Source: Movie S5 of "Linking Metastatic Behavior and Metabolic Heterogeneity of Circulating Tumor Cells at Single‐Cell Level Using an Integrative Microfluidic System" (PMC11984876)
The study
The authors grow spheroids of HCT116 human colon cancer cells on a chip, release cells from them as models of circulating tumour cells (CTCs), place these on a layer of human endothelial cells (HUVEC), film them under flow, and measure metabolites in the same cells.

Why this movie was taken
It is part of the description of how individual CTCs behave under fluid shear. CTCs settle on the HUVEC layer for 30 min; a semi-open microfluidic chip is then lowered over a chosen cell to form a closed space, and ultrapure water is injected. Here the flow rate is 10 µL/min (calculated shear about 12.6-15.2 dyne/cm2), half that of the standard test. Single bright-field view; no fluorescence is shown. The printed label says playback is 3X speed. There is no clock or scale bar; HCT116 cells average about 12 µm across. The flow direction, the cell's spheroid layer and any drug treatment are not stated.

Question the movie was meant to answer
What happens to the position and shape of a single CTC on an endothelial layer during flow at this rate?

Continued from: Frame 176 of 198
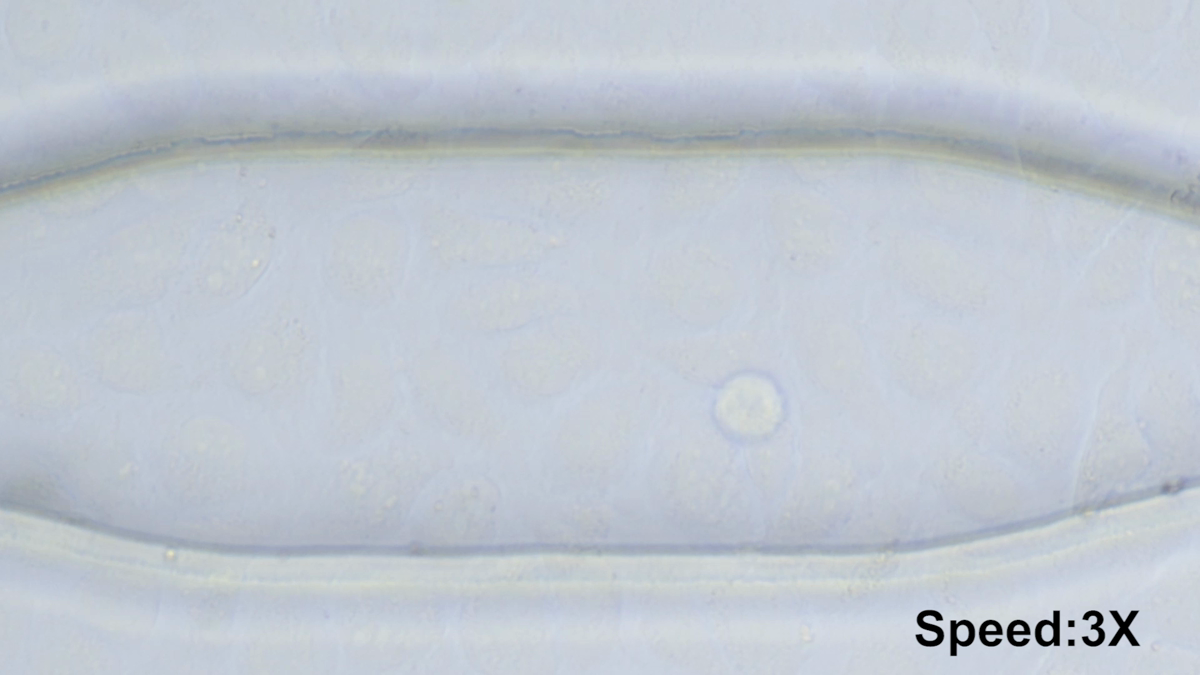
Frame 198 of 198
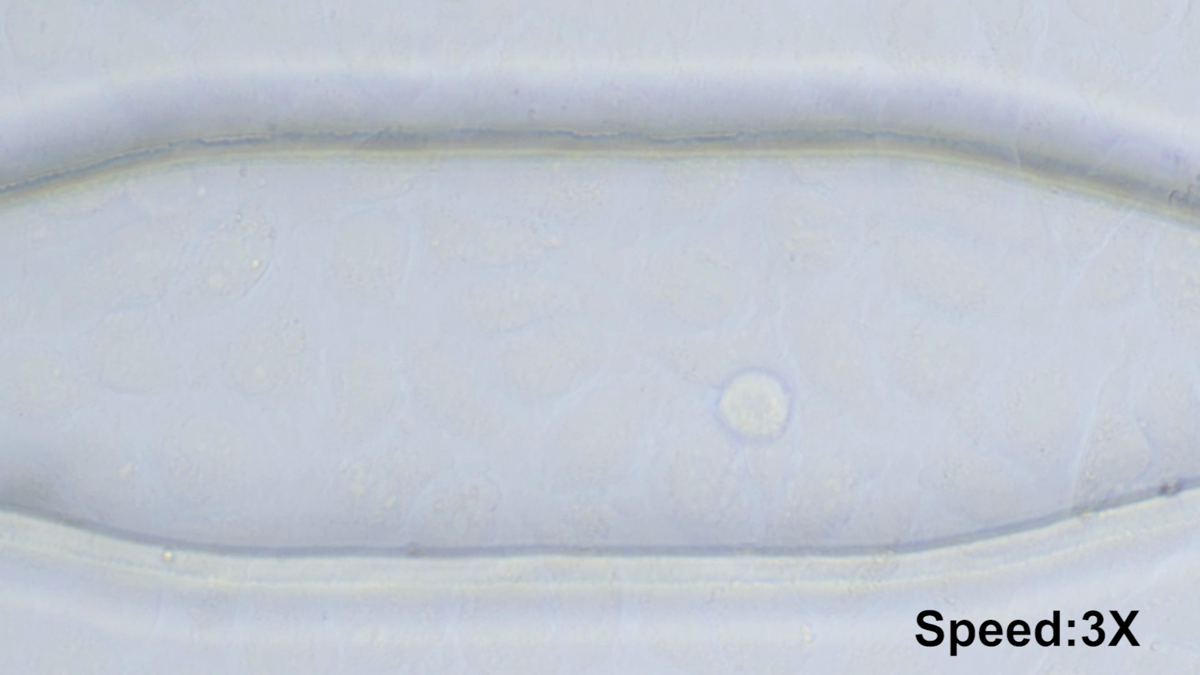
The tumour cell still holds to the endothelium, but it is yielding at its contact. Its centre creeps steadily by nearly 2 µm along the chamber, about a ninth of its present width, while nearby endothelial nuclei and granules stay put. Its trailing and leading edges both advance, so widening alone cannot account for the shift, and focus is nearly constant. The chip walls drift slightly the opposite way, so they are not carrying it. In the study's other films from a similar chamber, tumour cells move toward the same end of the chamber before some are swept off, so this is probably the downstream direction. Stretching or stepwise loss of adhesions, or slow rocking under drag, could explain the creep; slight rolling cannot be seen on so plain a sphere.

The cell's outline looks slightly angular on its trailing side, but overall it is no less round than at the start of this stretch. Uneven cortical tension or pull at the contact is possible. It does not elongate into a teardrop, collapse or lose its continuous rim, and it widens by no more than about 1%.

The endothelial sheet shows no visible retraction. Overall, this one cell stayed attached and nearly round while probably swelling by osmosis through most of the film; that shows neither how strong its adhesions are nor whether it is still viable.

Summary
A single HCT116 tumour cell, modelling a CTC, faces drag on its contact with the HUVEC layer and osmotic water entry from the injected ultrapure water. It stays attached throughout and widens from the start, by about 15% by frame 68, 29% by frame 139 and 37% by the end. Growth slows but shows no true plateau until perhaps after frame 175. If the cell stayed spherical, it ends at about 2.5 times its starting volume; flattening or focus could explain part of this.

In frames 141-175, abrupt changes across tumour cell, endothelium and field outside the chip come mainly from refocusing, not lysis or junction opening. The chip meanwhile creeps about 4 µm over the still endothelium, and at frame 176 it slips back while both cell types stay put. The tumour cell then creeps on along the chamber to frame 198 without detaching or visibly bursting. The endothelial sheet shows no clear retraction. Adhesions and cortex probably provide the hold and shape, but neither is labelled. With no clock, times are frame numbers.

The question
Largely answered for this cell. It stays attached, which fits the title card's label, "stable adhesion", but it is not motionless. Frames 21 and 198 show a net shift of about 5 µm relative to the endothelium, roughly two-fifths of its starting width. Up to frame 139 it moves about 2-3 µm, mostly across the chamber, while it swells unevenly; from frame 139 it moves about 3 µm along the chamber, with nearly 2 µm of that after frame 175. In the companion film of a rolling-stopping-detaching cell at 20 µL/min (Movie 2), the cell travels over 20 µm before it is lost, so this creep is small. Cells in the other films move toward the same end of the chamber, so the late creep is probably downstream. Slight rotation of an almost featureless sphere could be hidden. The cell stays nearly round, without a teardrop shape. Flow onset is not visible and there is no no-flow control, so shear cannot be fully separated from osmosis.

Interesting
First, the cell widens greatly without visible collapse. The Movie 2 cell, at twice the flow rate, also widens by about a fifth over 70 frames, as this one does, which favours osmosis over flattening by drag. In CHO cells, distilled water raised mean volume by about 240% in two minutes, with slow ruptures in some cells (PMC7750460); the slower swelling here may mean residual medium, gradual unfolding of membrane or solute leakage. I am fairly confident it swells, but not of the mechanism. Compare isotonic flow with water, using a volume dye, a viability dye and block of VRAC (volume-regulated anion channel), which opens on swelling and releases chloride and organic osmolytes (PMC6600467).

Second, fine lines meet the cell in several focal planes (frames 152, 156, 161). One of them divides a granular endothelial body from a smoother one and is present from the first frames, so the cell probably sits at or near an endothelial junction, which could strengthen its hold. Confidence is moderate for location and low for function; folds or thin processes remain possible. Stain VE-cadherin and tumour membrane, then compare detachment at junctions and over cell bodies.

Third, the late creep (frames 175-198) could mean stretching or stepwise bond loss, or slow rocking on the contact. The chip's slip at frame 176 did not carry the cell, and it kept creeping while the chip drifted the other way, so I am confident of the creep but unsure of its cause. Its slightly angular trailing outline is uncertain. Track beads to establish flow direction, image contact area and F-actin, and block integrins.

